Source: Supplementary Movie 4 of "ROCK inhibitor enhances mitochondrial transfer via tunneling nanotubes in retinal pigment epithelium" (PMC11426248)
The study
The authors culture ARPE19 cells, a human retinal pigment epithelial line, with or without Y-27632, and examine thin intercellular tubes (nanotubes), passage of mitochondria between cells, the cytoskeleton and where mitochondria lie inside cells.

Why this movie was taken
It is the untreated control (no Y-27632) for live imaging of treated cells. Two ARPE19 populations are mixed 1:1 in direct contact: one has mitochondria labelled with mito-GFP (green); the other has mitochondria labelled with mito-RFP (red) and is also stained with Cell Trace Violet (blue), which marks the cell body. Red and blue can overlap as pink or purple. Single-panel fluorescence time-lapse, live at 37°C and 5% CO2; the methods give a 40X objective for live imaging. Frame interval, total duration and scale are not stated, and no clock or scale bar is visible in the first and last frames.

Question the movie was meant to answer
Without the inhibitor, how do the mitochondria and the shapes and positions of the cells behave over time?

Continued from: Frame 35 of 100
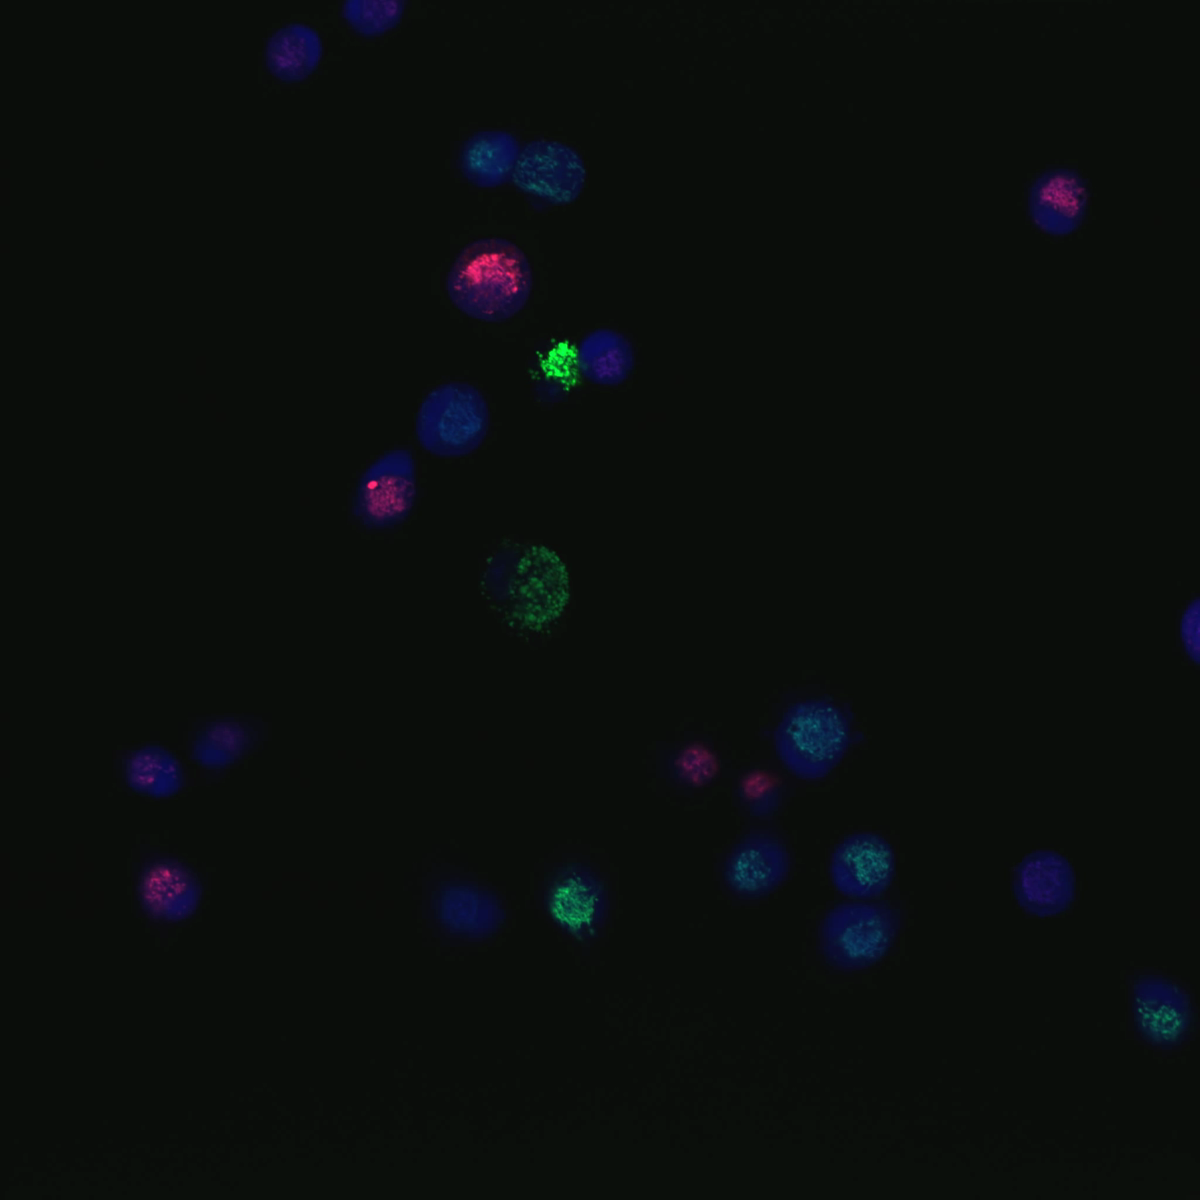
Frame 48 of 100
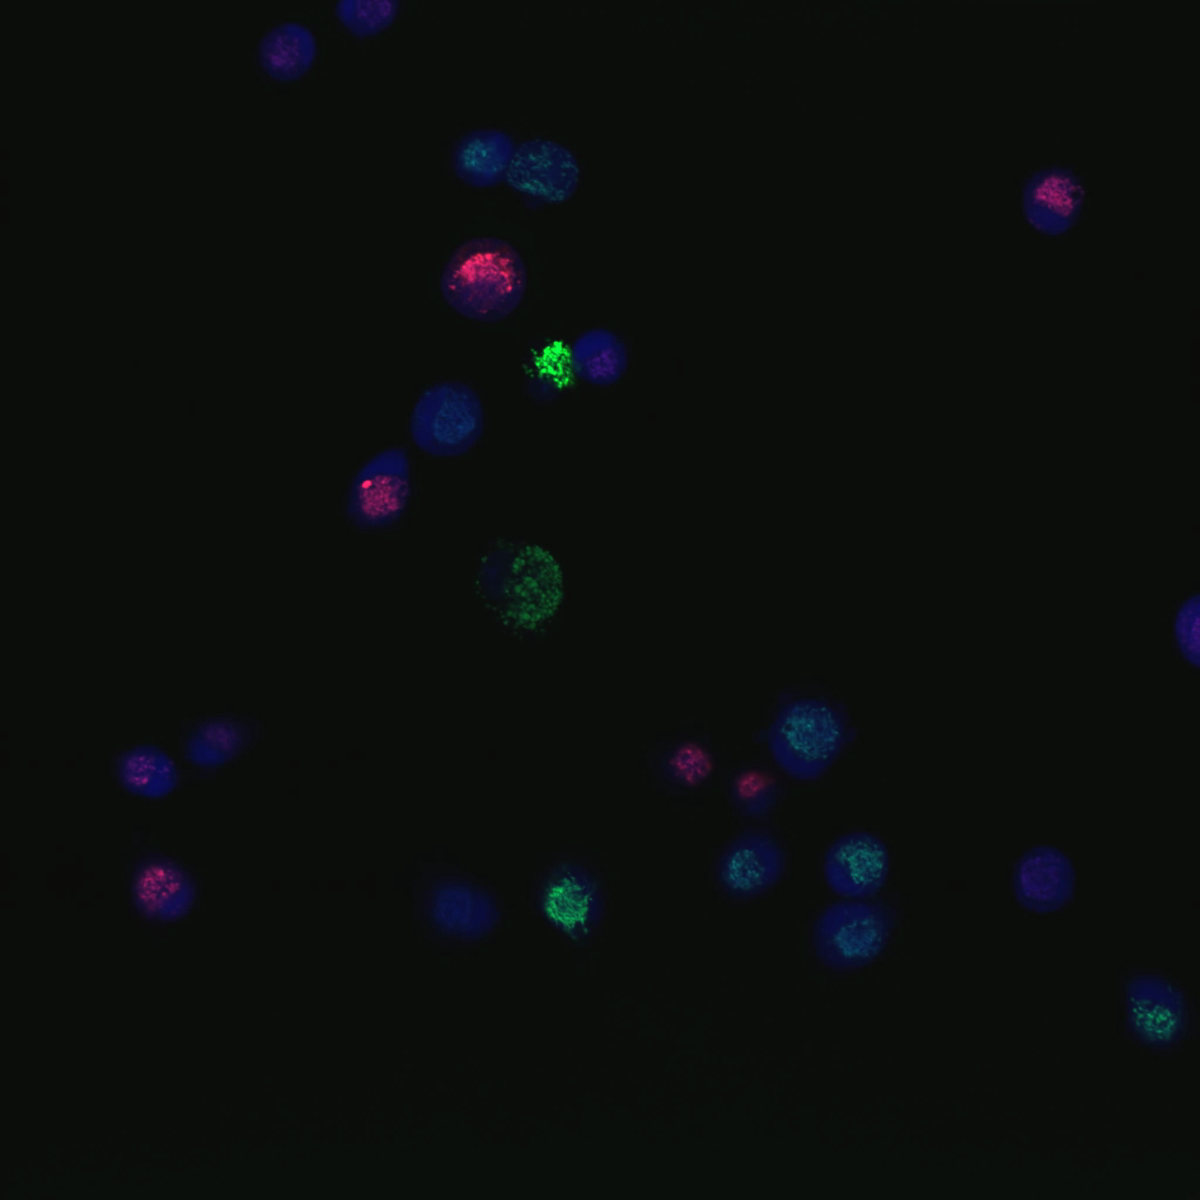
The cells remain in the same rounded, weakly spread state, so nearly half the movie has passed without a process, a visible bridge or a change of neighbours. The brightest mito-GFP cell has stopped sliding and rests against its mito-RFP neighbour, perhaps because it has found a firmer foothold. The isolated, faintly mito-RFP cell near the right edge still lags the shared drift a little; with its outline round and no leading edge, slipping remains likelier than crawling.

The clearest internal change is in the upper-right mito-RFP cell, where the dark space at the margin has widened to roughly a sixth of the cell's width and now has thin mitochondria curving around it. It lacks both dye and mitochondrial label, so it is probably a fluid-filled vacuole that pushes mitochondria outward as it swells. Light stress, poor attachment or ordinary fluid uptake could each cause this.

The large mito-RFP cell keeps its cap. The brightest mito-GFP cell reshuffles its cluster slightly, showing that its organelles are not frozen in place, yet none appears in its touching neighbour. Here, mobility plus contact is not enough for detectable transfer.

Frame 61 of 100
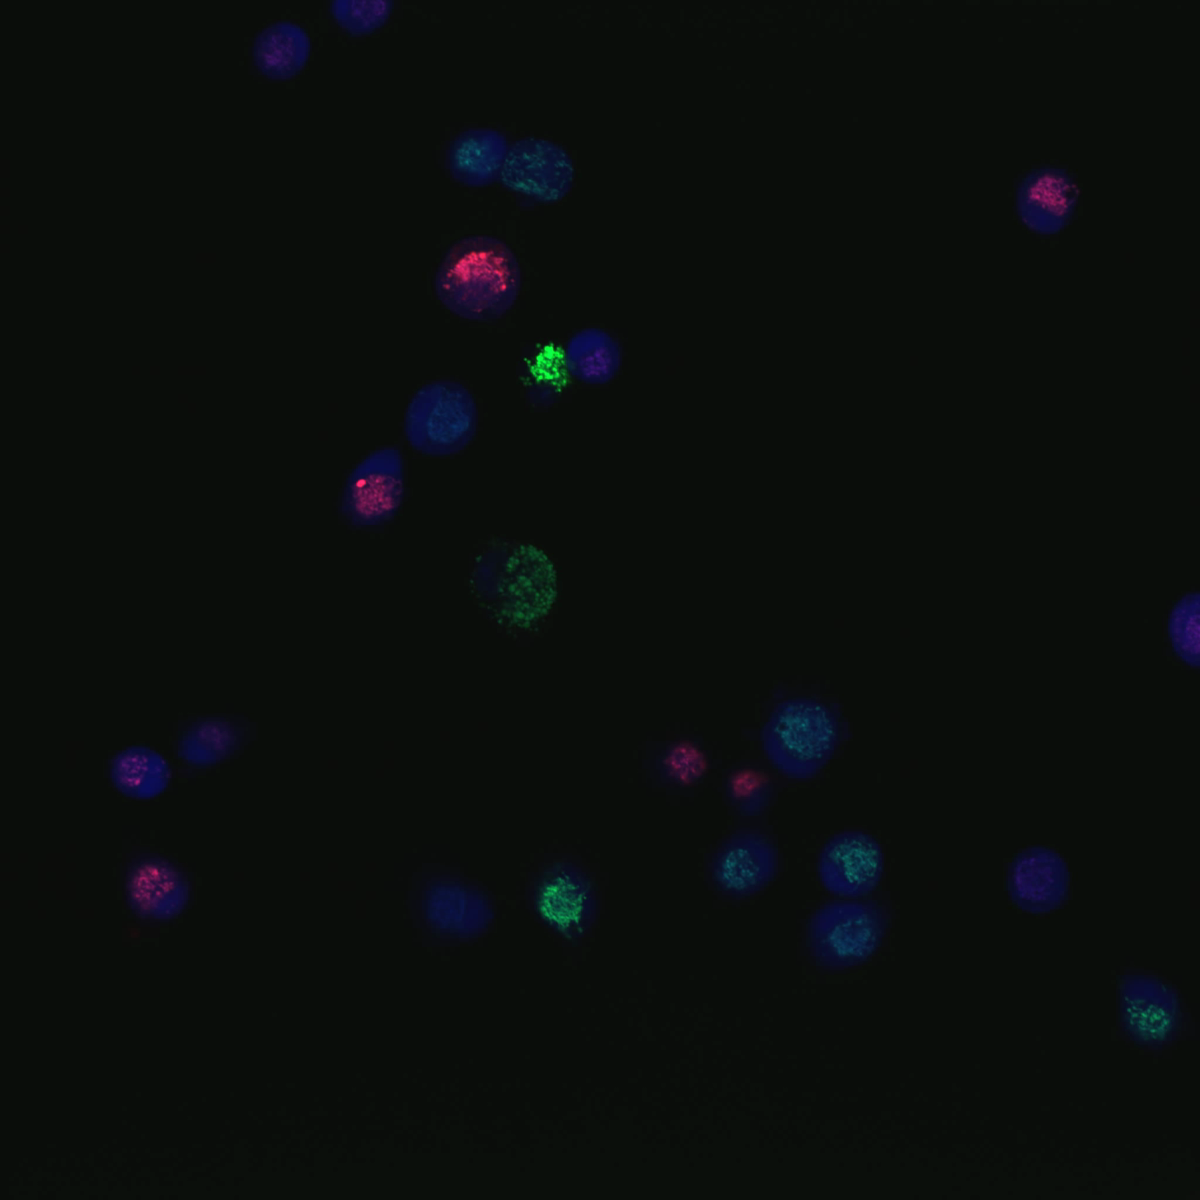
The cells remain in their rounded, weakly attached state. The isolated, faintly mito-RFP cell near the right edge now keeps pace with the shared drift, so it has probably come to rest; it still shows no leading edge, which weakens any idea that it was starting to crawl. The brightest mito-GFP cell slips back slightly along its mito-RFP neighbour, by less than a tenth of that cell's diameter, so its hold on the dish is still loose.

Mitochondria make only small local moves. The dots in the brightest mito-GFP cell lie lower beside the neighbour mainly because the whole cell has shifted. In the upper-right mito-RFP cell the dark space has stopped widening and stays ringed by fine mitochondria, so it is a lasting structure, as a vacuole would be. The large mito-RFP cell keeps its cap along the upper margin, and the bright spot in the other mito-RFP cell persists.

No process or bridge is visible, and mito-GFP remains undetectable inside the touching neighbour. With ROCK uninhibited, these cells show no sign of sharing mitochondria, although poor attachment alone could also limit spreading and exchange.

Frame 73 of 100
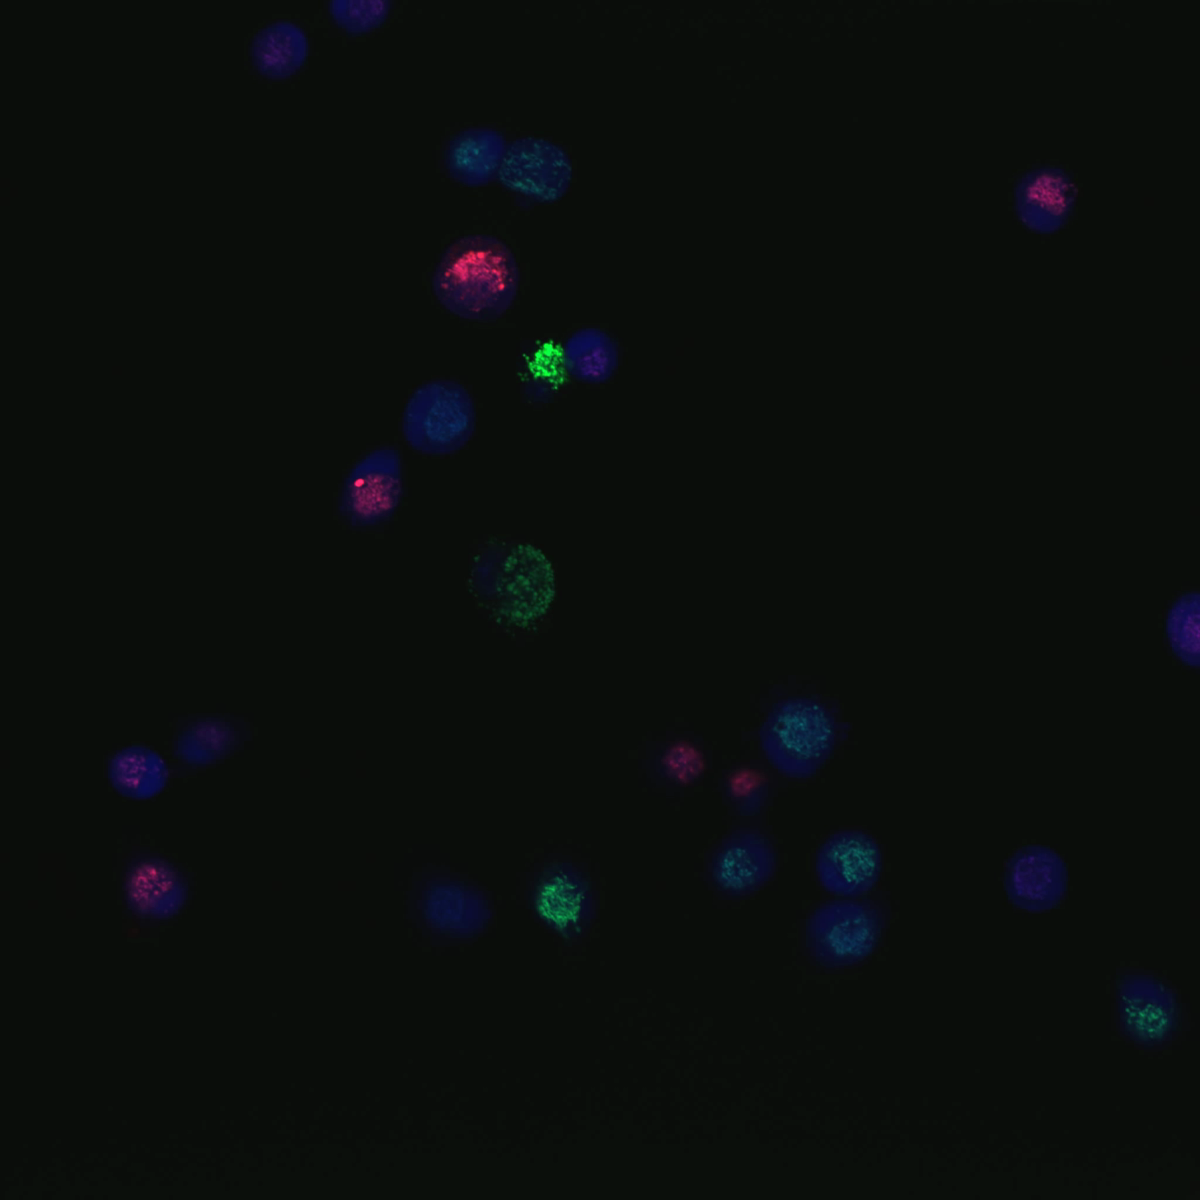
The cells stay in their rounded, weakly attached state. None spreads, extends a process or changes neighbours, and the isolated, faintly mito-RFP cell near the right edge still moves only with the shared drift, which supports the view that its slipping has ended.

Mitochondria shift only within their own cells. In the brightest mito-GFP cell a few outlying dots change place, while none appears in the touching mito-RFP neighbour. The large mito-GFP cell keeps its dots and the same mitochondria-poor region along one side, perhaps occupied by the nucleus. Its mitochondria have neither joined into a visible network nor spread into that space, so long-range transport and net fusion are probably low at this stage. The cap in the large mito-RFP cell also holds.

The cells are not breaking up, but they are not entirely quiet. The dark, probably vacuolar space in the upper-right mito-RFP cell persists. The uppermost cell of the mito-GFP group also keeps a round gap among its mitochondria, and faint dyed bumps, perhaps small blebs, sit on its margin. These could be mild stress, though the markers do not test viability. Cell Trace Violet has faded to about two thirds of its starting strength in most cells, as photobleaching would do.

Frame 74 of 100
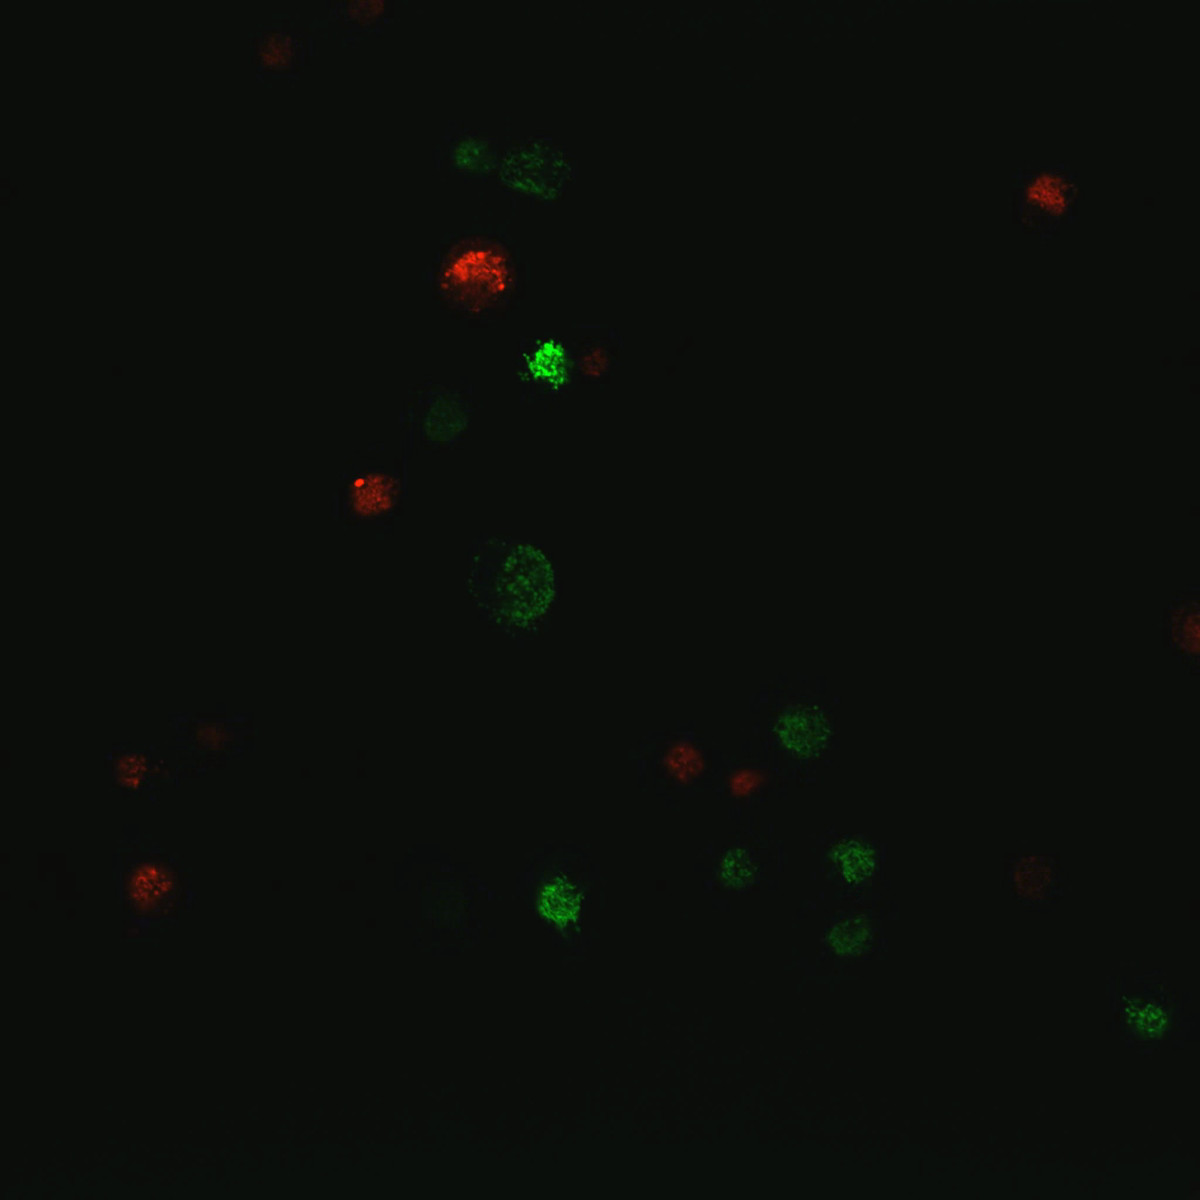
The cells do nothing new in this step. Cell Trace Violet drops out of all of them at once while mito-GFP and mito-RFP stay in place, repeating the earlier one-frame gap, so this is again a lost channel rather than dye leakage or cell death.

The gap gives a late check on exchange. With the violet gone, each cell with readable mitochondrial label still shows mainly mito-GFP or mito-RFP, just as it did at the first gap. At the touching pair, a faint blurred fringe of mito-GFP lies on the contact line, as it did at the start. It is probably out-of-focus label at the donor's edge, because it has neither grown nor sent dots inward, and the body of the neighbour shows only its own faint mito-RFP. The two small mito-RFP cells beside the mito-GFP group also remain unmixed. Transfer without ROCK inhibition is therefore undetectable so far, although a few dim mitochondria could be missed.

In the mito-GFP group, some mitochondria look like short, tangled threads rather than separate dots, so fragmentation is not uniform across the culture. They remain compact, probably because these rounded cells have not spread their microtubule tracks.

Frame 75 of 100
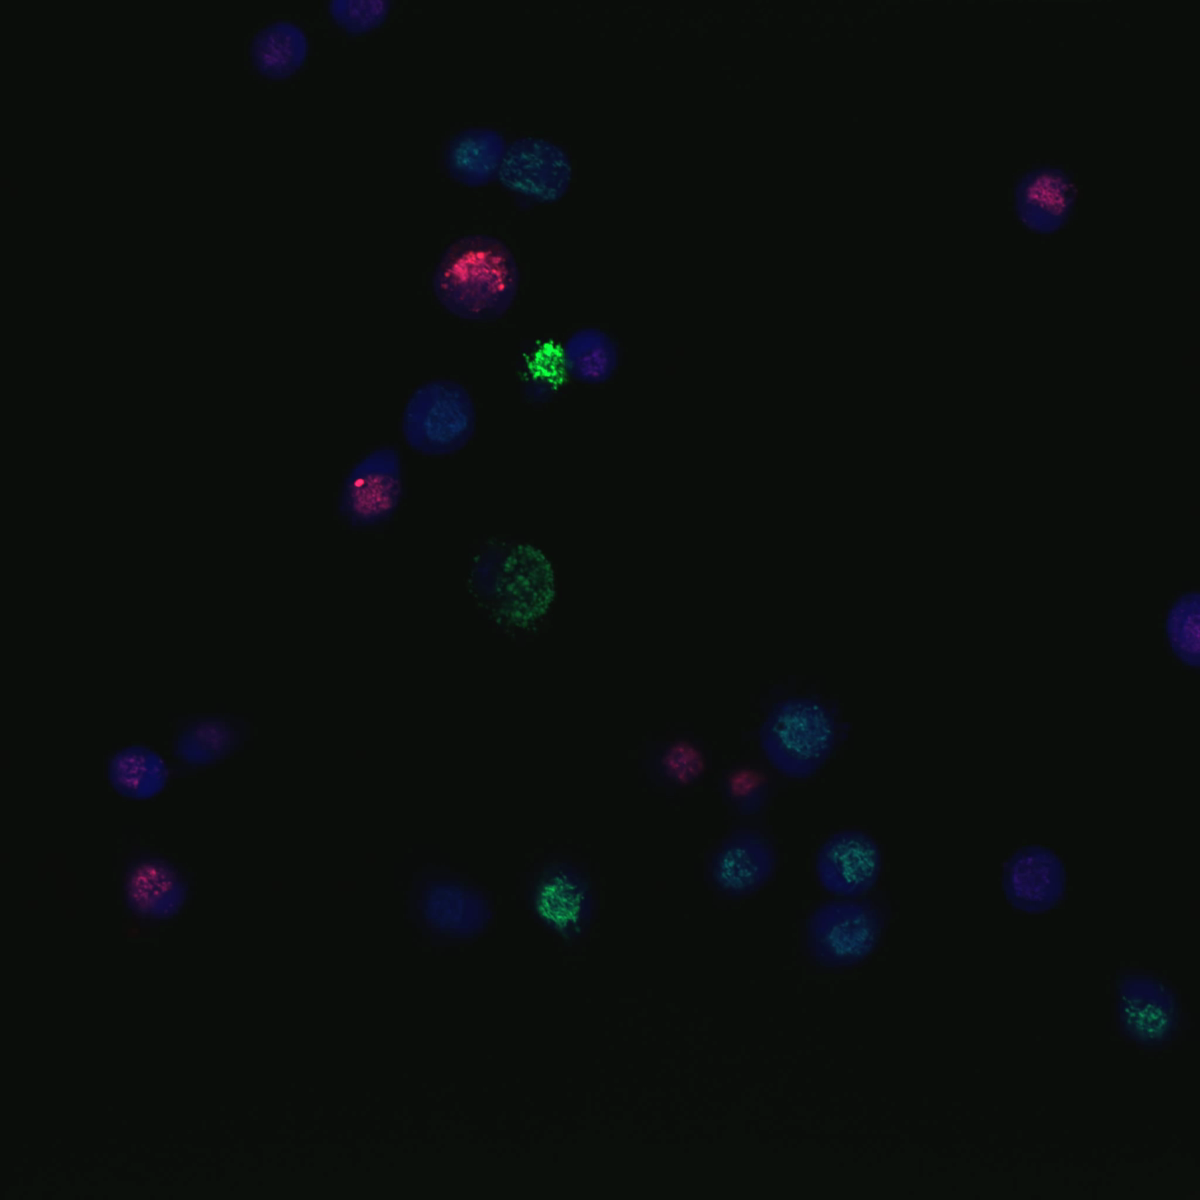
The cells hold their rounded state, and Cell Trace Violet returns to all of them at about the strength it had just before the gap. This confirms the second loss as a one-frame gap in the channel. The dye is bound to cell proteins, so its return says little about viability.

With the cell bodies visible again, the mito-GFP group shows how little of each cell its mitochondria occupy. The short, tangled threads sit in a compact patch inside a wider dyed body, and in the cell nearest the lower right corner they crowd one end, leaving the other almost empty. The nucleus, or cytoplasm that the mitochondria have not entered, could fill that space. Two neighbours in the group lie almost edge to edge, yet no dyed process joins them. In one, the tangle comes close to the facing side; in the other, most mitochondria sit back from it. There is thus no matched gathering of mitochondria at the gap. Both cells carry mito-GFP, so an exchange between them would be invisible in any case, and a very thin nanotube could be missed.

